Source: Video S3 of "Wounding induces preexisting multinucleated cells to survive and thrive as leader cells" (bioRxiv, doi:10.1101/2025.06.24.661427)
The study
The authors scratch or otherwise open gaps in cultured sheets of MDCKII cells (a dog kidney epithelial line) and follow cells that contain more than one nucleus, asking what becomes of them and what they do during wound healing.

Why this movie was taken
It goes with Fig. 3A, live imaging of a multinucleated cell located near the wound edge. The cells carry a p21 promoter-driven RFP reporter, so RFP reports p53 transcriptional activity; it is not a membrane or nuclear marker. No drug treatment is mentioned for this movie. The opening frame is transmitted light with RFP overlaid in red; the closing frame shows RFP alone in grey. The two views appear to be played one after the other, so the clock may restart; this is inferred from the frames. The clock is hh:mm, from 00:00 to 02:30; the methods give 15 min between images. Whether 00:00 is the moment of scratching is not stated. The scale bar is unlabelled here; 20 µm in the matching figure.

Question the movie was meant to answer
How does an RFP-positive multinucleated cell near a wound behave over time, in shape and position, relative to the wound area?

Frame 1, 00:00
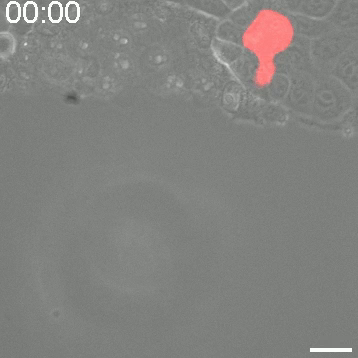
MDCKII cells form a one-layered kidney epithelium, tied together by cadherin junctions and anchored to the substrate by integrins. When a gap opens, edge cells normally extend Rac- and Arp2/3-driven lamellipodia and pull followers along through their junctions, while cells further back can send cryptic protrusions beneath their neighbours. The RFP here reports p21 promoter activity, so a bright cell has had p53 active for long enough to accumulate the protein. In other work, failed cytokinesis can activate p53 through the extra centrosomes it leaves behind (PMC5287111), and p53–p21 signalling promotes leader behaviour in migrating epithelial sheets (PMC9091983). The experiment asks whether such a multinucleated cell stays put, is expelled or moves into the wound.

At the start the wound is bare, and the sheet borders it with a mix of broad, flat, vesicle-rich cells and more compact ones. One cell stands out as strongly RFP-positive among neighbours with no visible reporter. It sits just behind the margin, not at it, and is already polarized: a rounded body about 25 µm across narrows into a blunt process pointing at the gap, its tip still separated from free space by edge cells, including a granular one directly in its path. The process is probably squeezing between or under them, though a single frame cannot show movement. RFP fills the cell, so its nuclei cannot be counted reliably here.

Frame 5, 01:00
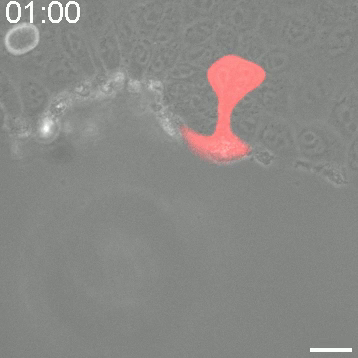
The multinucleated cell has gained the wound edge and is building a broad leading front there, while its nuclei stay behind. Its process reaches in among the margin cells by 00:15 and spreads from 00:30. By 01:00 the front is a crescent over 30 µm wide facing bare substrate, joined to the body by a stalk about 7 µm wide. Its diffuse RFP boundary suggests a thin lamella, probably driven by Rac and Arp2/3. The granular cell that occupied the margin before the process arrived now overlaps the front and keeps its own bright outline, which fits passage underneath, but this view cannot establish height.

The body shifts by about as much as its neighbours, through sheet advance, stage drift or both, while the tip outpaces it: protrusion precedes rear translocation. Two nuclear outlines show in the body from 00:15 onward, so it is probably binucleate. The vesicle-rich zone has given way to a granular rim, so those cells were probably damaged.

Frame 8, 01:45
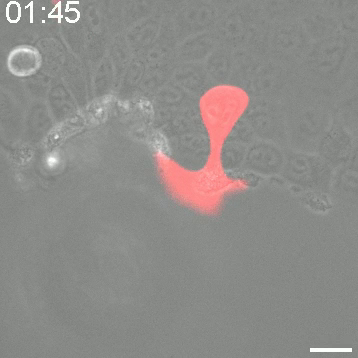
The multinucleated cell is now spreading its front over open substrate while its nuclei still trail behind, so it behaves as a leader without yet having moved its whole body to the edge. The tip advances mostly after 01:15, turning the crescent into an asymmetric lobe about 45 µm wide. It gains about 25 µm, roughly twice the shift of neighbouring cells, whereas the body moves only slightly more than they do. The lobe extends to one side while the opposite flank narrows to a point, suggesting locally sustained Rac–Arp2/3 protrusion, with weaker protrusion or retained adhesion on that flank.

The body narrows, and the stalk about doubles in width at 01:15 before thinning again. This may be cytoplasm being driven forward by rear actomyosin contraction, though the frames cannot prove flow. The nuclei, clearer now, have not entered the stalk. The granular margin patch stays near the base while the front extends past its bright rim onto open substrate, so it is probably old margin material that the cell passed beneath, rather than the cell's own vesicles.

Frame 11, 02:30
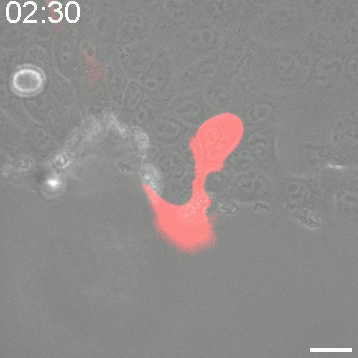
The multinucleated cell is narrowing and advancing its front, while its body only keeps pace with the surrounding sheet. The pointed flank withdraws throughout, with the largest step by 02:15, probably through local adhesion release and actomyosin contraction, cutting the front from about 44 to just over 30 µm wide. The tip advances another 18 µm or so, slower than before. The rear moves about 13–14 µm, no more than many neighbours, and the body stays about 34 µm behind the granular margin patch, so the cell's own rear migration is not yet detectable. The cell is now nearly 70 µm long, with both nuclei behind the stalk. They lie more nearly along its axis, and the body bulges toward the stalk, as expected if they are being drawn forward.

The granular patch spans the front's base and continues past its flank as the RFP edge draws in. It crosses the cell's boundary, as overlying margin material would, which favours passage beneath the edge, although height is still not resolved.

A faint RFP-positive cell becomes visible farther back from 02:00. Its reporter may be rising past the display threshold, but it sends no process to the wound.

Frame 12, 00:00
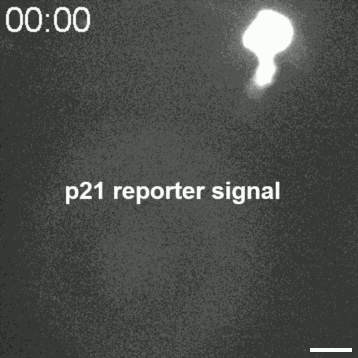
The multinucleated cell has not retracted. The clock has restarted and its starting state is shown again, now with the p21 reporter alone. The cell already has a rounded body about 25 µm across and a blunt process toward the wound. This view adds a dim patch extending about 6 µm beyond the bright tip and leaning to one side. It is probably a thin lamella carrying too little RFP-filled cytoplasm to show in the overlay, although out-of-focus light could contribute. If so, my first note placed the true tip too far back: Rac–Arp2/3-driven protrusion had probably begun before 00:00.

p53 activity therefore precedes the spreading seen later, but this does not show that it causes it. The cell's signal is saturated, so its promoter activity cannot be graded, and no other cell stands out above the haze. Given the later shift of the sheet, the faint second cell probably lay outside the field here, so this view cannot say whether its reporter later rose.

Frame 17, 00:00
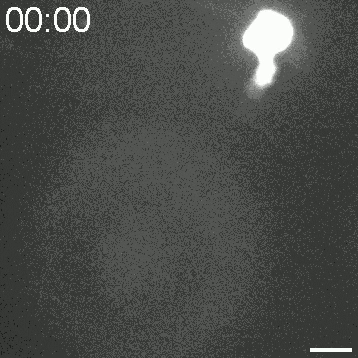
The multinucleated cell has not changed, because no biological time has passed: this is the same 00:00 image with the caption removed. Its body, blunt process and dim patch ahead of the tip are identical, so the repeat is no independent evidence that the patch is a lamella. The later reporter-only time points can test that, by showing whether the patch grows into the spreading front.

The area the caption covered holds no second RFP-positive cell. The weak haze there has no cell outlines and extends over what the transmitted-light view showed as bare wound, so it is probably background fluorescence or uneven illumination rather than low p21 promoter activity. At this display setting, the multinucleated cell remains the only one in the field with clear p53-dependent reporter output, although weaker expression in its neighbours could be hidden by the haze.

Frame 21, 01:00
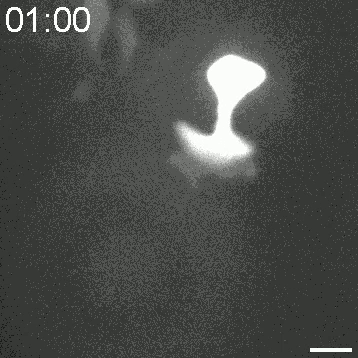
The multinucleated cell pushes a thin lamella ahead of its thicker, RFP-filled cytoplasm, then fills in behind it. The dim patch leans to one flank at 00:15, reaches sideways and forward by 00:30, and fans across the front by 00:45. Its irregular, pointed edge changes independently of the bright cytoplasm, supporting a lamella over out-of-focus light. The bright crescent's side arm at 00:45 occupies ground the patch covered at 00:30, consistent with Rac–Arp2/3 extension followed by cytoplasmic thickening. By 01:00 the lamella lies about 10 µm ahead and spans roughly 40 µm, so my overlay-based notes underestimated the front.

The bright tip moves about 40 µm, the body about 26 µm. Neighbouring cells in the transmitted-light view shift by a similar amount, sideways as well as forward, so most of the body's displacement is sheet movement or drift and only the tip's excess is clearly the cell's own.

At least two fainter RFP-positive cells become visible farther back by 00:45 as the field shifts, so their first appearance needs no new reporter expression. They are far dimmer and show no comparable front.

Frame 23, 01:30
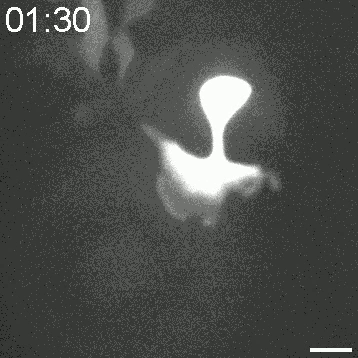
The multinucleated cell is enlarging the RFP-filled part of its front while its body advances little faster than the sheet. Its stalk swells from about 6 to 11 µm at 01:15, then thins to about 4 µm by 01:30. The front's bright area roughly doubles, about half of that gain coming before 01:15 and half after, while the body narrows. Forward flow driven by rear actomyosin contraction could do this, but the body's bright area falls by less than a tenth while the whole cell's grows by about a quarter, so spreading or thickening at the front must also be considered; saturated RFP shows area, not volume. The tip advances about 17 µm, mostly after 01:15. The body moves forward about 10 µm, similar to the fainter cells behind, so little of that is clearly its own migration; its sideways shift of about 5 µm is less shared.

The lamella stays ahead but breaks into lobes with brighter, curled rims, suggesting ruffling where Rac–Arp2/3-driven edges lift or fold instead of adhering. One flank forms a thin, backward-pointing spike, either a side protrusion or a stretched adhesion. The fainter cells still show no comparable front.

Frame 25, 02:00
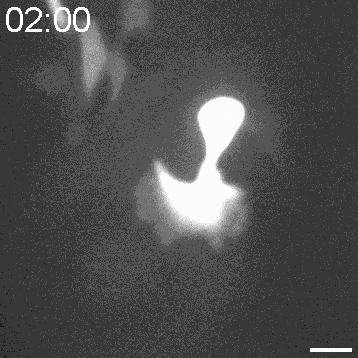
The multinucleated cell is reshaping its lamella and thickening the cytoplasm behind it, while its body moves no faster than the sheet. Its bright tip advances about 14 µm at an even pace; the body moves about 10 µm, the same as neighbouring cells.

By 01:45 the lobed, ruffled margin has become two smooth flank lobes, probably renewed Rac–Arp2/3 spreading with better adhesion. By 02:00 these have shrunk and small pointed projections extend from the front, so the cell keeps switching where it protrudes. The backward spike withdraws by 01:45, fitting release of a stretched adhesion, although an abandoned protrusion would look similar. The opposite flank draws in about 8 µm, so the front is already narrowing.

The front's base thickens back into the stalk, leaving a short waist about 5 µm wide. This fits continued cytoplasmic flow.

A brighter RFP-positive cell enters from behind as the field shifts. One of the fainter cells already in view brightens modestly while the cell touching it stays steady, and this takes it past the overlay's threshold by 02:00. Field shift alone cannot explain that; rising p21 promoter output is possible, as is a thicker or better-focused cell.

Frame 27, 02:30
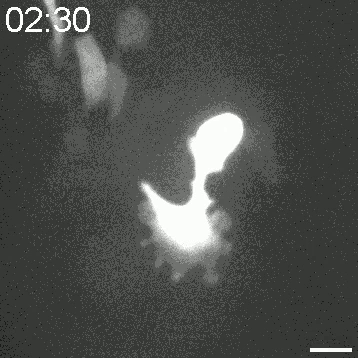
The multinucleated cell pulls in one flank, keeps advancing at the front and packs its body toward the stalk. The bright side arm shrinks mostly by 02:15, as in the overlay, probably by adhesion release and actomyosin contraction; the opposite spike persists as a tail. Meanwhile a smooth lamella spreads ahead, then by 02:30 gives way to short, knob-tipped projections. Probably the sheet withdraws between adhered points or ruffles, although filopodia-like outgrowth is possible. The margin is still unstable.

The bright tip advances about 12 µm and the body about 8 µm, no more than the 6–10 µm of the fainter cells, so the body still shows no migration of its own. By 02:30 the body elongates and forms an abrupt shoulder above a stalk still only about 5 µm wide, as expected if nuclei and cytoplasm are pressed toward a constriction, though RFP alone cannot show the nuclei. The cell remains RFP-bright and ends as a leader by its front, with its body still trailing.

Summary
MDCKII cells close a gap by extending adhesive, actin-driven fronts and pulling their bodies and neighbours after them. Here, a cell with active p21-promoter output, probably binucleate, starts just behind the margin at 00:00 as a rounded body with a blunt process already aimed at the wound. The process enters the margin from 00:15 and spreads from 00:30. By 01:00 it forms a crescent on bare substrate, with a thin lamella ahead, probably built by Rac and Arp2/3. Around 01:15 the stalk swells and then thins while the front enlarges, perhaps through forward cytoplasmic flow, although the body's bright area shrinks too little to account for the front's growth. From 01:45 to 02:30 the lamella repeatedly re-forms, one flank withdraws, and the body elongates toward the narrow stalk. From first to last frame the bright tip advances about 78 µm toward the wound and the body about 50 µm, while the cell nearly doubles in length to almost 70 µm. Neighbouring cells shift about as far as the body, through sheet advance or stage drift, so only the tip's excess is clearly the cell's own.

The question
Partly answered. This RFP-positive cell is not expelled within 2.5 h. It polarizes toward the wound, inserts its process through or beneath the margin, and holds a broad front on open substrate (overlay 00:00, 01:00, 01:45, 02:30; reporter-only 01:30 and 02:30 show the lamella best). A granular margin cell that was there before the process arrived stays overlapped with the front's base and crosses its outline, which favours passage beneath it, though height is not resolved. The tip clearly outpaces the body, so this is active elongation, not simple drift. The body keeps a constant distance of about 34 µm behind that margin patch from 00:45 on, so full relocation to the edge is not shown. In the companion control-scratch movie (Video S2), RFP-positive cells do bring their bodies to the edge over about 6 h, so this recording may simply be too short. Leader-like shape and position are clear, but whether it guides followers is not. One cell, without a p53-inhibited or mononucleate control, cannot show that multinucleation or p53 is the cause.

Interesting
1. The nuclei stay behind the stalk while the front moves out (overlay 01:00 to 02:30). Bulky paired nuclei may limit body translocation. Confidence is high in the lag, low in the cause. Test: label nuclei and membrane, compare mononucleate cells, and alter lamin A/C or myosin II activity.

2. Several dimmer RFP-positive cells farther back, some elongated, build no comparable front, and one of them brightens from about 01:30 while the cell touching it does not. Strong p53 output, extra nuclei or nearness to the edge might be required for a front, and p53 output may still be rising in some cells after wounding. Confidence is low, because position and reporter level vary together, the bright cell is saturated, and thickness or focus could alter brightness. Test: record unsaturated RFP with nuclear labels and a constitutive marker, then place reporter-graded cells at matched distances from the edge.

3. The lamella alternates between smooth spreading, ruffled lobes (01:30) and knob-tipped projections (02:30). This suggests unstable adhesion with retraction between anchored points, although filopodia-like outgrowth is possible. Confidence is moderate in the instability, low in the mechanism. Test: image actin and paxillin every few seconds, and vary matrix coating or inhibit Arp2/3 or formins.

